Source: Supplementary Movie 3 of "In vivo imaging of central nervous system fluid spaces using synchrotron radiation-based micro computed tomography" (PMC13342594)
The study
The authors develop fast synchrotron X-ray tomography of the whole brain in living, anaesthetised mice, to follow cerebrospinal fluid (CSF) spaces, solute transport and tissue motion.

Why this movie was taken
It belongs to the work mapping how a solute spreads in the CSF. A ventilated 12-week-old female C57BL/6J mouse received a barium nanoparticle X-ray contrast agent (480 mg Ba/ml) through a plastic cannula in the right lateral ventricle: 0.2 µl/min for the first 5 min (1 µl in total), then infusion stopped. Single panel, greyscale: each frame is one 2D radiograph (a projection through the head, not a slice), always from the 0° stage position, at 37.5 keV; strongly absorbing material such as bone looks dark. Frames are not registered to each other. Flat-field images were taken only before and after the series. One frame every 30 s; clock printed, 0 to 49 min. Pixel size at acquisition 6.45 µm; scale bar length not stated in the available text.

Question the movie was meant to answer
Where does contrast agent appear in this view, and how does its distribution change during and after infusion?

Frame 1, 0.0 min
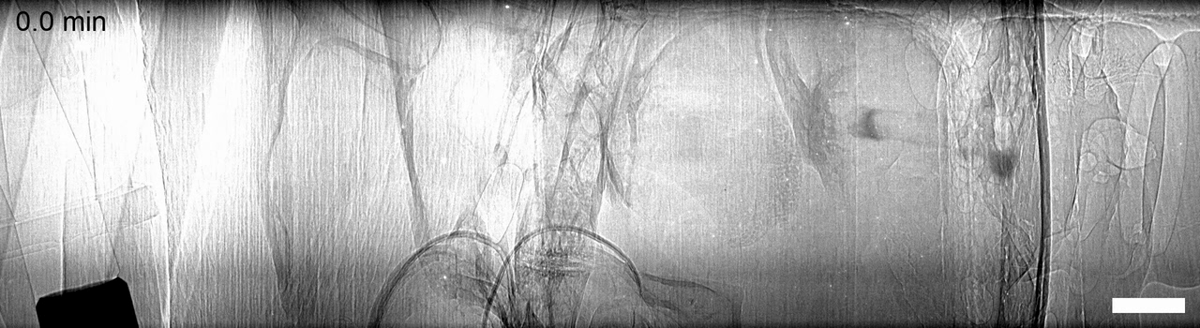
The system is the CSF space of a living mouse brain: paired lateral ventricles, the third ventricle, aqueduct and fourth ventricle, which open into the cisterns and subarachnoid space around brain and spinal cord. In mice, choroid plexus secretes CSF at a few tenths of a microlitre per minute or less; secretion, cardiac and respiratory pulsation and ciliary beating move and mix it, and it drains partly along cranial nerves, including through the cribriform plate. The experiment adds 1 µl of dense barium nanoparticles to the right lateral ventricle at a rate comparable to secretion, so early spread will combine injection push with natural transport, whereas later spread will reflect transport alone.

At time zero the projection shows anatomy, seen from the side. The cannula enters the brain through the skull roof, which puts dorsal on the cannula side and the skull base and jaw opposite. The overlapping bony domes are probably the two tympanic bullae, at the ventral, caudal corner of the braincase, offset because the head is slightly rolled; the nose lies beyond the field, and the loops beyond the dorsal skin are probably mounting material. The faint outline ending in a compact dark spot is the cannula with dense material at its tip, before contrast arrives. Branching edges ventral to the skull base belong to jaw and throat tissue. No ventricle is outlined, since CSF and brain absorb X-rays almost equally, so this frame is the baseline.

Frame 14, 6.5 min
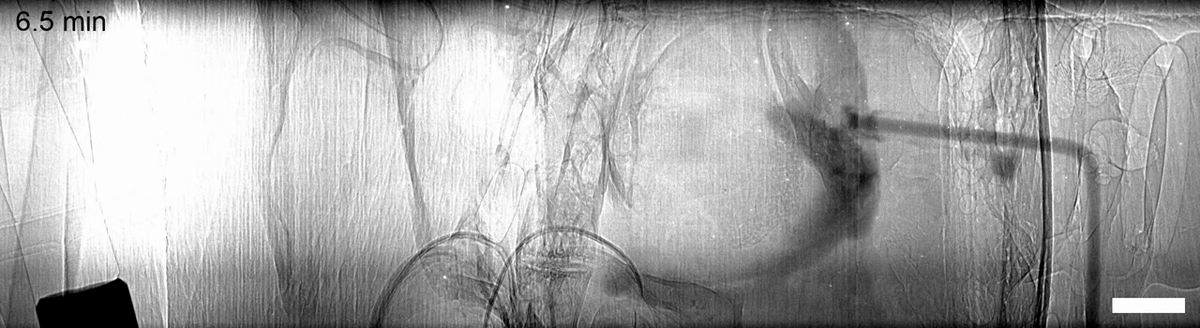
Infused contrast has entered the ventricles and is being carried through them in bulk. The cannula fills from 1.0 min, contrast reaches its tip by 2.0 min, and by 2.5 min traces already run rostrally toward the frontal horn and caudally along the lateral ventricle. By 4.0 min a thin arm has curved around the back of the thalamus to a blunt ventral end near the bullae, and by 6.5 min the whole C-shaped band is darker. Its dorsal part overlaps the right lateral ventricle with the dorsal third ventricle; the arm is probably a temporal horn, although the caudal third ventricle overlaps it. A fainter streak leaves the band caudally, perhaps toward the aqueduct.

From about 5 min two weaker pools appear: a crescent dorsal to the band, where the opposite lateral ventricle projects, and a pale sheet ventral to the thalamus, the ventral third ventricle. Contrast therefore crosses the midline and descends within minutes. Diffusion would move nanoparticles only tens of micrometres in this time, so injection push probably dominates, helped by pulsatile mixing.

Darkening between 5.5 and 6.5 min shows that delivery outlasts clock 5 min, through a late start or pressure relaxing in the line. The dark spot at time zero was not infused contrast arriving; it is fixed material at the cannula tip.

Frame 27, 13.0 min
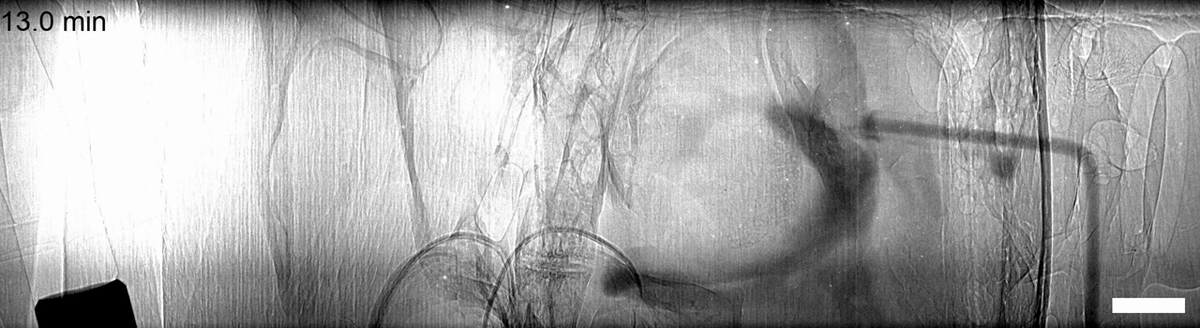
Delivery ends and the contrast now mixes between ventricles. The infused right side darkens steadily until 9.5 min, then abruptly pales, losing roughly half its added absorption by 13.0 min. The downstream spaces do the opposite: the blunt ventral end darkens until about 12 min, the crescent of the opposite lateral ventricle rises and levels off, and the sheet of the ventral third ventricle keeps gaining. The concentrated agent therefore drains from the infusion site into the dorsal third ventricle, across to the other side and down around the thalamus, probably by pulsation, ciliary mixing and CSF flow once the injection push is gone. Absorption summed over the imaged brain also falls by about a fifth, so some agent has probably left the field, perhaps along the streak that runs caudally from the band toward the aqueduct. Drifting illumination limits that estimate.

The blunt end does not advance, which suits the closed end of a ventricular horn or recess.

The dense knob of contrast just beyond the cannula tip shrinks between 9.5 and 11 min, as expected when inflow stops, while the fixed dark spot at the tip remains. The column in the cannula still reaches the tip.

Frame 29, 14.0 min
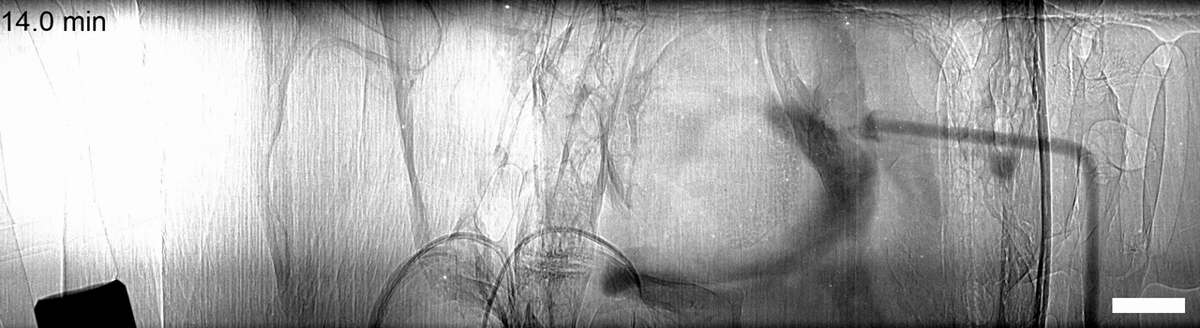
The ventricular contrast keeps its outline over this minute but is still being redistributed. The infused right side loses about a tenth of its added absorption, and the blunt ventral end pales slightly, while the crescent of the opposite lateral ventricle and the sheet of the ventral third ventricle hold level. The ventricles are therefore still evening out: the most concentrated pool dilutes fastest, and the late-filling chambers receive about as much agent as they lose. The brightening ventral to the jaw, where no CSF lies, reflects illumination or something outside the animal and not clearance.

Diffusion would move nanoparticles very little in a minute, so pulsatile mixing and slow bulk flow are the likelier movers. From other work, secretion would replace under about 1% of total mouse CSF in this time, but the ventricles hold only part of that volume, so they can be flushed faster.

At the cannula, the end of the contrast column has begun to slip back from the tip, by less than 0.1 mm. That suggests pressure in the line is no longer pushing agent into the brain.

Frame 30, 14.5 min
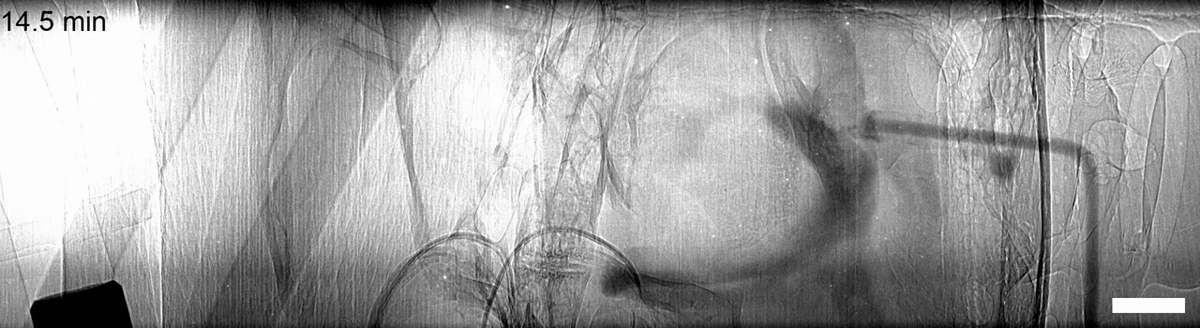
The contrast in the ventricles shows no visible change of outline over these 30 s, although the infused side pales by a further few per cent, continuing its slow dilution. The blunt ventral end, the opposite lateral ventricle and the ventral third ventricle stay almost as dark as before, so the redistribution has no new destination that can be seen.

The obvious change lies ventral to the skull base, where broad, straight-edged, oblique shadows now cross the jaw and throat region. They are not contrast in CSF: they appear within one interval, do not connect to the ventricles, and run across soft-tissue borders that stay nearly in place. A dense block of hardware below the jaw shifts at the same moment while the braincase and cannula hold still, so an external object, probably tubing, tape or part of the holder, has moved in the beam. A projection cannot show its depth. Because such objects alter brightness here, brightness changes outside the brain cannot be read as contrast movement.

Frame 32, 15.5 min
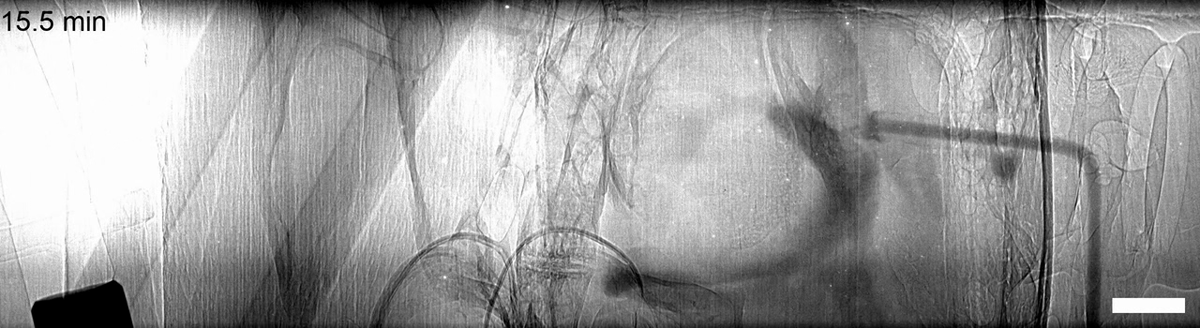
The labelled ventricles keep evening out. Over this minute the infused right side pales by nearly a tenth and the blunt ventral end slightly, while the opposite lateral ventricle and ventral third ventricle hold their contrast. The difference between the concentrated and the late-filling pools therefore narrows, as mixing without further delivery would predict. No new space becomes labelled.

The cannula is still mostly full, but the end of its contrast column now lies about 0.2 mm back from where it stood, so the reserve in the line is creeping away from the brain and not seeping into the ventricle. Falling line pressure or the dense suspension settling outward could cause this.

The oblique shadows over the jaw and throat slide toward the skull base, about 0.4 mm in the first half minute and less than half that in the second, while the soft-tissue borders beneath them and the skull stay nearly in place. This independent, slowing drift strengthens the view that they come from an external object settling in the beam path and not from tissue movement.

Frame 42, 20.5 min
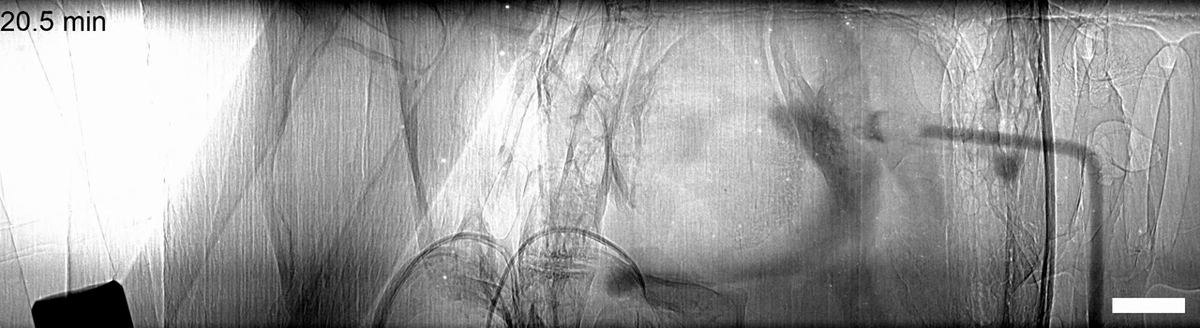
The labelled CSF now declines in every visible chamber. The infused side, the dorsal third ventricle and the blunt ventral end have each lost roughly a quarter of the contrast they held at 15.5 min, and the opposite lateral ventricle and ventral third ventricle, until now level, have also begun to fade by about a tenth. Equalisation between ventricles is therefore giving way to loss from the ventricular system, probably by fresh CSF flushing agent onward, although no exit route can be seen.

The cannula column continues to slip back, reaching about 0.3 mm from the tip by 19.5 min, then jumps to about 0.8 mm by 20.5 min. The ventricle does not darken as the lumen empties, so the contrast is retreating into the line and not being discharged. Falling line pressure, or the dense suspension sinking along the tubing outside the head, probably draws it back. Fluid from the ventricle probably follows, though a gas bubble cannot be excluded from this view. The dark spot left at the tip is the material seen at time zero, not residue.

The shadows over jaw and throat keep creeping toward the skull base over nearly stationary soft tissue, so they still look external.

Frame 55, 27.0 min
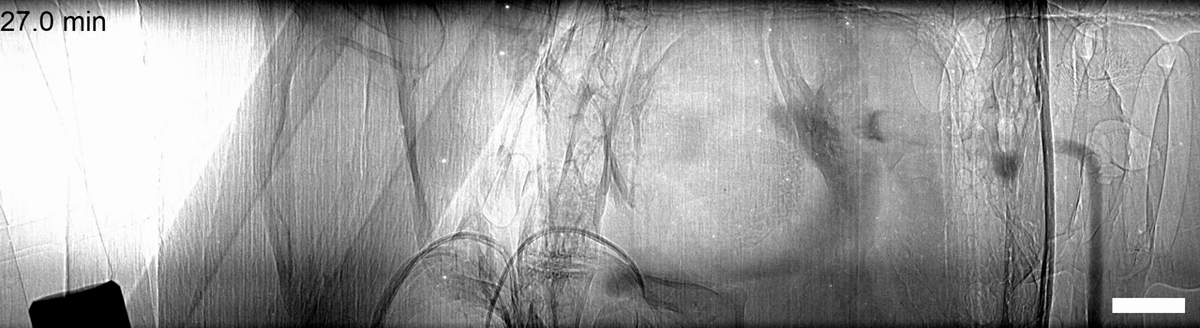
The ventricles keep losing contrast while the cannula empties away from the brain. Over these 6.5 min the infused side, dorsal third ventricle and blunt end lose roughly a quarter to a third of what they held, and the opposite lateral ventricle and ventral third ventricle lose about a fifth. Because all chambers fade together without changing outline, dilution and outflow with CSF explain this better than transfer from one ventricle to another.

The end of the cannula column creeps to about 1.1 mm from the tip by 24.5 min, then retreats quickly to about 2.7 mm, at the bend in the tubing, by 27.0 min. Clearing starts at the brain end and runs outward, so this is withdrawal into the line. The emptied lumen keeps a faint absorption, and coronal slices of the same animal show it about as dense as the labelled CSF, not dark like gas. Ventricular fluid has therefore probably been drawn up behind the column, mixed with agent left in the lumen. At a lumen width near 0.15 mm, this retreat takes only about 0.03 to 0.05 µl, too little to explain the fading.

The external shadows over jaw and throat keep creeping toward the skull base.

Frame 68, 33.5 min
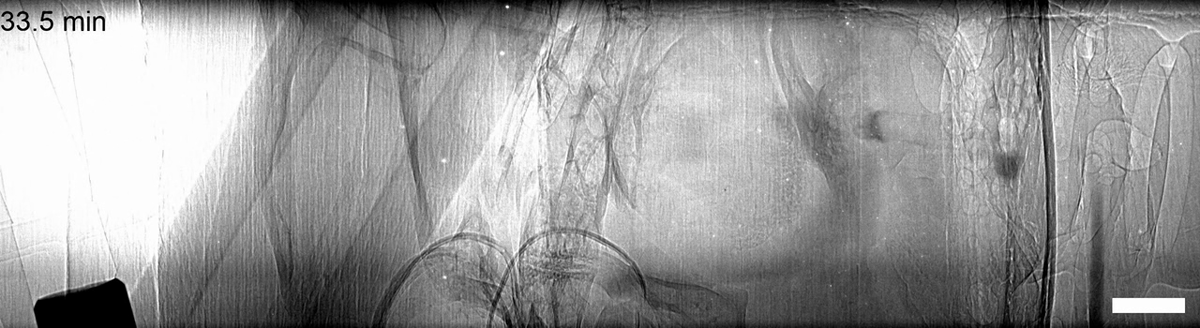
The labelled pool keeps fading at a similar pace throughout the ventricles. Between 27.0 and 33.5 min every visible chamber, including the infused side, the dorsal third ventricle, the opposite lateral ventricle, the ventral third ventricle and the arm with its blunt ventral end, loses about a fifth to a third of its remaining contrast. The dark patch beside the cannula tip seems to resist only because unlabelled anatomy darkened it before infusion; its added contrast falls like the rest.

Such shared, proportional loss is what well-mixed ventricles would show if fresh CSF displaced labelled CSF. Published mouse secretion rates could add a volume comparable to the 1 µl infused over this interval, which fits. Absorption summed over the imaged brain also falls, so agent is probably leaving the field and not merely spreading within it, although drifting illumination could contribute and no exit route darkens. The blunt end fades with its neighbours, which weakens the idea of a closed pocket that only accumulates agent.

The cannula column withdraws past the bend to about 3.6 mm from the tip, with no darkening at the brain end. The lumen behind it stays faintly absorbing, as diluted contrast would.

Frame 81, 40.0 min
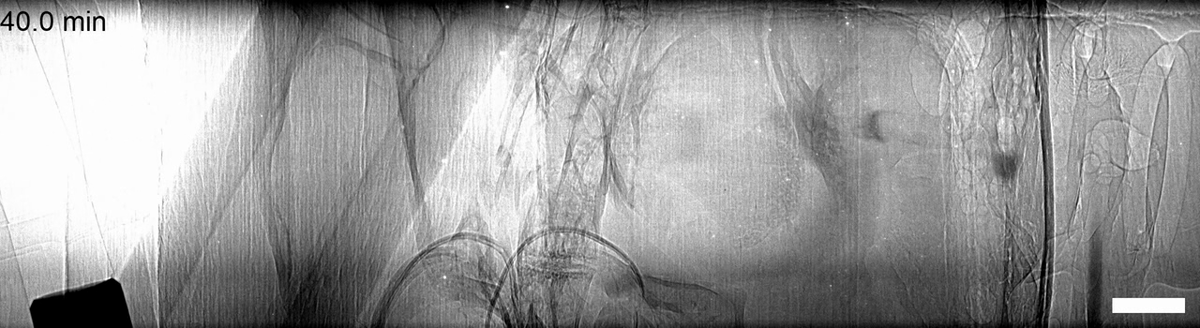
The ventricular contrast continues to decline without entering a visible new pathway. All the ventricular pools pale further; in coronal slices of the same animal the lateral and dorsal third ventricles lose about a fifth of their remaining contrast between 33.5 and 40.0 min. The lateral and third ventricles stay faintly outlined against the pre-infusion view, so the system still holds dilute agent. Steady flushing by fresh CSF, with the agent carried out of the imaged part of the brain, remains the likeliest explanation, though uneven, drifting illumination limits confidence. The patch near the cannula tip is mostly anatomy that was dark before infusion, so it is not evidence that agent is held against choroid plexus or the cannula track.

The cannula column retreats farther down the straight tubing, to about 4.2 mm from the tip, with no matching darkening in the brain, so renewed delivery looks unlikely.

The shadow over jaw and throat reverses direction. Its dorsal edge now withdraws ventrally, fastest around 35.5 to 36.5 min, while the skull and soft-tissue borders beneath it stay nearly in place. One-way settling therefore no longer explains its motion, but an external object still does. The brightening it uncovers is not contrast clearance.

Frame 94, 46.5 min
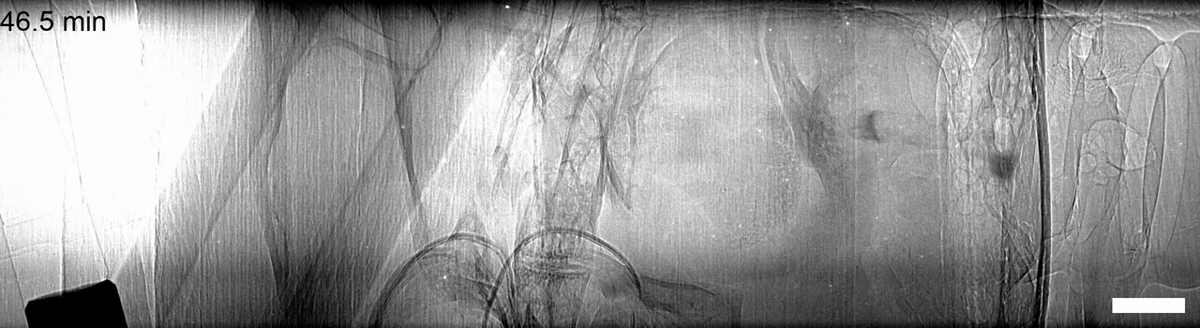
The labelled CSF is still declining, although the remaining signal is now too faint to follow easily in single projections. In coronal slices of the same animal, the lateral and dorsal third ventricles lose about another fifth of their remaining contrast between 40.0 and 46.5 min, much as in the previous interval. The ventricles have therefore not reached a plateau: loss stays roughly proportional to what remains, with a half-time near 17 min since about 20 min. The ventral third ventricle, which filled last, falls least. No pathway toward the cisterns becomes visible, and the nose and spinal canal lie outside this view, so the exit route cannot be judged here.

The withdrawing cannula column retreats to the edge of the field; its end is still visible at 45.5 min and is barely in view, if at all, by 46.5 min. The infused ventricle does not darken as it goes, again arguing against late delivery. The whole retreat of about 5 mm represents only about 0.1 µl in this narrow lumen.

The shadow edge over jaw and throat moves slightly ventrally, then stays nearly still from about 42 min, and the skull holds, so the external object appears to have settled.

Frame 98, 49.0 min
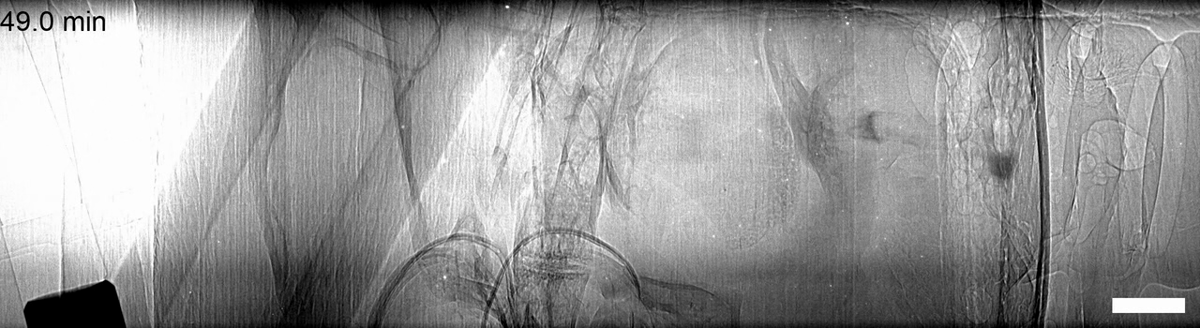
The labelled CSF shows no change large enough to see over these last 2.5 min. With the half-time near 17 min of the preceding interval, only about a tenth of the remaining contrast should leave, so this stillness does not mean that clearance has stopped. Compared with the view before infusion, the lateral and third ventricles are still faintly darker, so dilute agent remains. The tissue borders and the shadow edges over jaw and throat hold nearly still.

The dark spot at the cannula tip is unchanged and looks as it did at time zero, so it is fixed material and neither residue nor a meniscus. The emptied lumen remains slightly absorbing, as dilute contrast would be.

Across the series, contrast fills the right ventricle until 9.5 min, spreads to the opposite and third ventricles, then fades from all of them in parallel, as expected if injection push dominates early and CSF mixing and outflow dilute the agent later. Absorption summed over the imaged brain falls to about a fifth of its peak, so much of the agent has probably left this view. Drifting illumination and the limited field make that an estimate and leave the exit route unresolved.

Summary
Choroid plexus secretes CSF into the ventricles, and pulsation and cilia mix it as it moves toward the cisterns. Barium nanoparticles report where concentrated agent lies. In this side view the cannula enters through the skull roof into the right lateral ventricle. Contrast reached the tip by 2.0 min, ran rostrally and caudally by 2.5 min, and curved around the thalamus to a blunt ventral end by 4.0 min. The infused side darkened until 9.5 min, beyond the nominal 5 min infusion, then lost about half its added absorption by 13.0 min while the opposite lateral ventricle and ventral third ventricle filled. From about 15 to 20 min all chambers faded, with a half-time near 17 min.

The cannula column began slipping back at about 13 min, jumped between 20.0 and 20.5 min, passed the bend around 27 min and reached the edge of the field by about 46.5 min. The dark spot at the tip and much of the patch beside it were present at 0.0 min, so they are not retained agent.

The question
The movie largely answers it. During infusion, contrast appears in the right lateral ventricle and dorsal third ventricle (2.5 to 4.0 min), then from about 5 min in the opposite lateral ventricle and the ventral third ventricle. After delivery ends the infused side falls and the far chambers rise to a maximum at about 13 to 15 min. All then fade, but contrast remains at 49 min: coronal slices of the same animal keep about 13 to 31% of each chamber's peak.

A single projection superimposes chambers, so naming rests partly on those slices. The curved arm is probably a temporal horn, overlapped by the caudal third ventricle. Absorption summed over the imaged brain falls to about a fifth of peak, which suggests that agent leaves the field, but drifting illumination and display scaling make this approximate. The nose and spinal canal lie outside the view.

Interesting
First, contrast crosses to the opposite ventricle within minutes, and the chambers fill in sequence: right lateral (peak 9.5 min), dorsal third (10 min), opposite lateral (13.5 min), ventral third (about 14.5 min). Confidence is high for the order, moderate for the drivers. Cardiac-gated flow imaging would separate push from pulsation.

Second, all chambers then fade roughly in parallel. Proportional loss is what mixed ventricles flushed by fresh CSF would show. In other mice, a 17 kDa agent fell by about 70 to 80% in the lateral ventricles within an hour when awake or under low-dose isoflurane, but by only 30% under high-dose (PMC12224956), so anaesthetic depth could matter here. Confidence is moderate. A repeat at two anaesthetic depths would test it.

Third, the cannula column retreats as the ventricles fade. The emptied lumen is about as dense as labelled CSF, so fluid, not gas, probably replaced it. The retreat of about 5 mm is only about 0.1 µl, too small to explain the loss. Confidence is high for retreat, moderate for CSF backflow. A valved line with pressure recording would test it.

